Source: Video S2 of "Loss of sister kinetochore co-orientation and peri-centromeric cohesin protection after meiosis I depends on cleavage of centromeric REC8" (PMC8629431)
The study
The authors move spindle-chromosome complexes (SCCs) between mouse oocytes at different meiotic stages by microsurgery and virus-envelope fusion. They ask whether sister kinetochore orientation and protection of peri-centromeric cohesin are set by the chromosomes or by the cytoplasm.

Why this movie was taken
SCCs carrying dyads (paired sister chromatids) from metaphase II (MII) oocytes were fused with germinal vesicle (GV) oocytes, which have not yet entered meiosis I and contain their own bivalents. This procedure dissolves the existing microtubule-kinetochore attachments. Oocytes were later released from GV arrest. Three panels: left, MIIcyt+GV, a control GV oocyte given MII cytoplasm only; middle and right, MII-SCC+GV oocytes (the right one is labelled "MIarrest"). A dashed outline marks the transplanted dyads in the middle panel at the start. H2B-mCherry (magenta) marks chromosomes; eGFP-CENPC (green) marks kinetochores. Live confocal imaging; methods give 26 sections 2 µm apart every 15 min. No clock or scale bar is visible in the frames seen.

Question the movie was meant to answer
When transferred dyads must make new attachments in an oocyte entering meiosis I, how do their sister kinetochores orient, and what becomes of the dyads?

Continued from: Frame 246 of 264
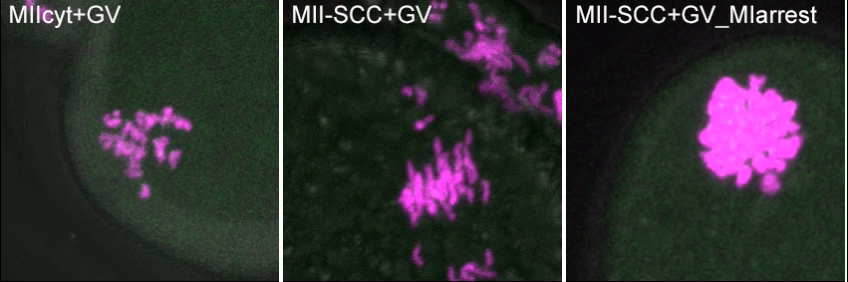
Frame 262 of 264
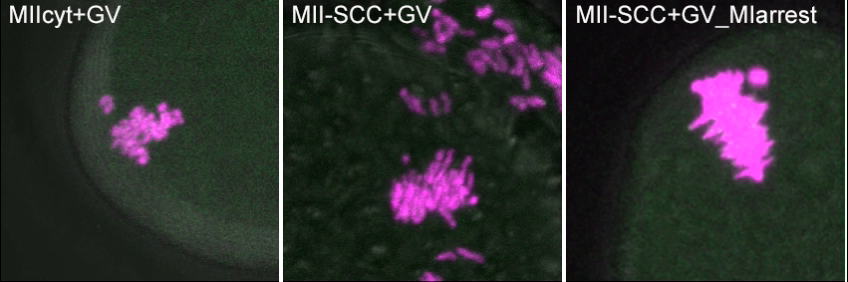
The arrested oocyte still holds its bivalents in metaphase I near the end of the movie. As the spindle apparently turns, the rosette becomes a narrow plate with tapered points on both faces, as expected of homologous kinetochores pulled toward opposite poles. This supports reading the rosette as an end-on view. The rounded late arrival is first half hidden behind one end of the plate. At the next time point a similar body lies at the other end, beside one face, and stays there. If they are the same body it has been carried round with the turning spindle and is spindle-associated without being aligned, but a different body cannot be excluded. Donor dyads in the plate cannot be told from bivalents.

The middle oocyte's plate tightens again after one chromosome stretches from its end. Toward the polar body, several short bodies now form a row, with others on the opposite side. Their grouping toward both presumed poles strengthens the case for single chromatids, and so for dyads having bioriented and split at anaphase I, though CENPC never resolves this here.

The control's scattered dyads regather, leaving one outside, consistent with metaphase II congression.

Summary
Meiosis I holds bivalents under tension until separase cleaves arm cohesin, while protected peri-centromeric cohesin keeps sisters paired. No clock is visible, but the images change every five frames, so at 15 min per time point the movie covers roughly 13 h.

Two oocytes left prophase by frame 11 (about 0.5 h), and the arrested one between frames 16 and 26 (about 0.75–1.25 h). Host bivalents passed through belt-like prometaphase arrays, reaching a first plate in the arrested oocyte around frame 86 (about 4 h). Donor dyads gathered at the same probable spindle, mostly along one flank.

The middle oocyte began anaphase I at frame 126 (about 6.25 h), formed a probable polar body by 151, and then built a metaphase II-like plate with persistent strays on both sides. The control segregated without strays between frames 187 and 192 (about 9.5 h), expelled a probable polar body by 206, and was still congressing its dyads at the end. The arrested oocyte never segregated; its alternating rosette and tapered plate probably reflect spindle rotation.

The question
The movie answers this partly. The transferred dyads most likely bioriented, with sisters facing opposite poles, and split at anaphase I. In the middle oocyte no chromosomes stayed behind (frame 131), yet small bodies later lay toward both presumed poles of an aligned plate (frames 161–262), as single chromatids would. They look like the loose rods left off the plate in the study's companion movie, where dyads went into meiosis I oocytes on their own spindle. Timing fits too: mouse oocytes with many univalents, whose unpaired sister kinetochores mostly face one pole, usually arrest in meiosis I (PMC3898714), yet this oocyte divided early. Host chromosomes in the same cytoplasm mostly aligned, and the control had no strays at anaphase. This favours orientation, and loss of cohesin protection, being carried by the chromosome. In the arrested oocyte, paired donor bodies with gaps (frames 161–181) are compatible with stretched sisters; the earlier flank position is not decisive. Two limits remain. CENPC never resolved donor sister kinetochores, so whole, unaligned dyads remain possible, and the control had not formed a plate by the end, so it cannot show how few strays are normal in meiosis II.

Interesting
1. The middle oocyte entered anaphase 13 time points (about 3.25 h) before the control, although both lost their nuclear haze within one time point of each other and extra unattached kinetochores might be expected to delay it. Donor SCCs might bring cell-cycle regulators or speed spindle assembly. The meiosis I checkpoint is only weakly triggered by a few misaligned chromosomes (PMC3898714), so the lack of delay is less surprising than the early start. Confidence is low, with one oocyte each. Timing many oocytes from envelope breakdown, with Mad2 and securin reporters, would test it.

2. Donor dyads in the arrested oocyte brightened steadily, from about a quarter of the display ceiling around frames 58–78 to near it by frame 173, while cytoplasmic background barely changed. Condensed chromosomes may take up new H2B without replication. A sudden step at frame 41, shared by two oocytes, is an imaging change and lies before this rise. Confidence is moderate, since depth varied and host chromatin was saturated, so no ratio could be taken there. Fixed-gain imaging and H2B photobleaching would test it.

3. The control's two chromosome sets each lay under a cortical bulge (frame 192), but only one was expelled. In activated mouse oocytes at anaphase II, two protrusions also form, and spindle rotation picks one at random (PMC8448345). The same may happen here at anaphase I. The event is clear, the mechanism a guess. Imaging actin, myosin and microtubules while inhibiting Ran or Cdc42 signalling would test it.

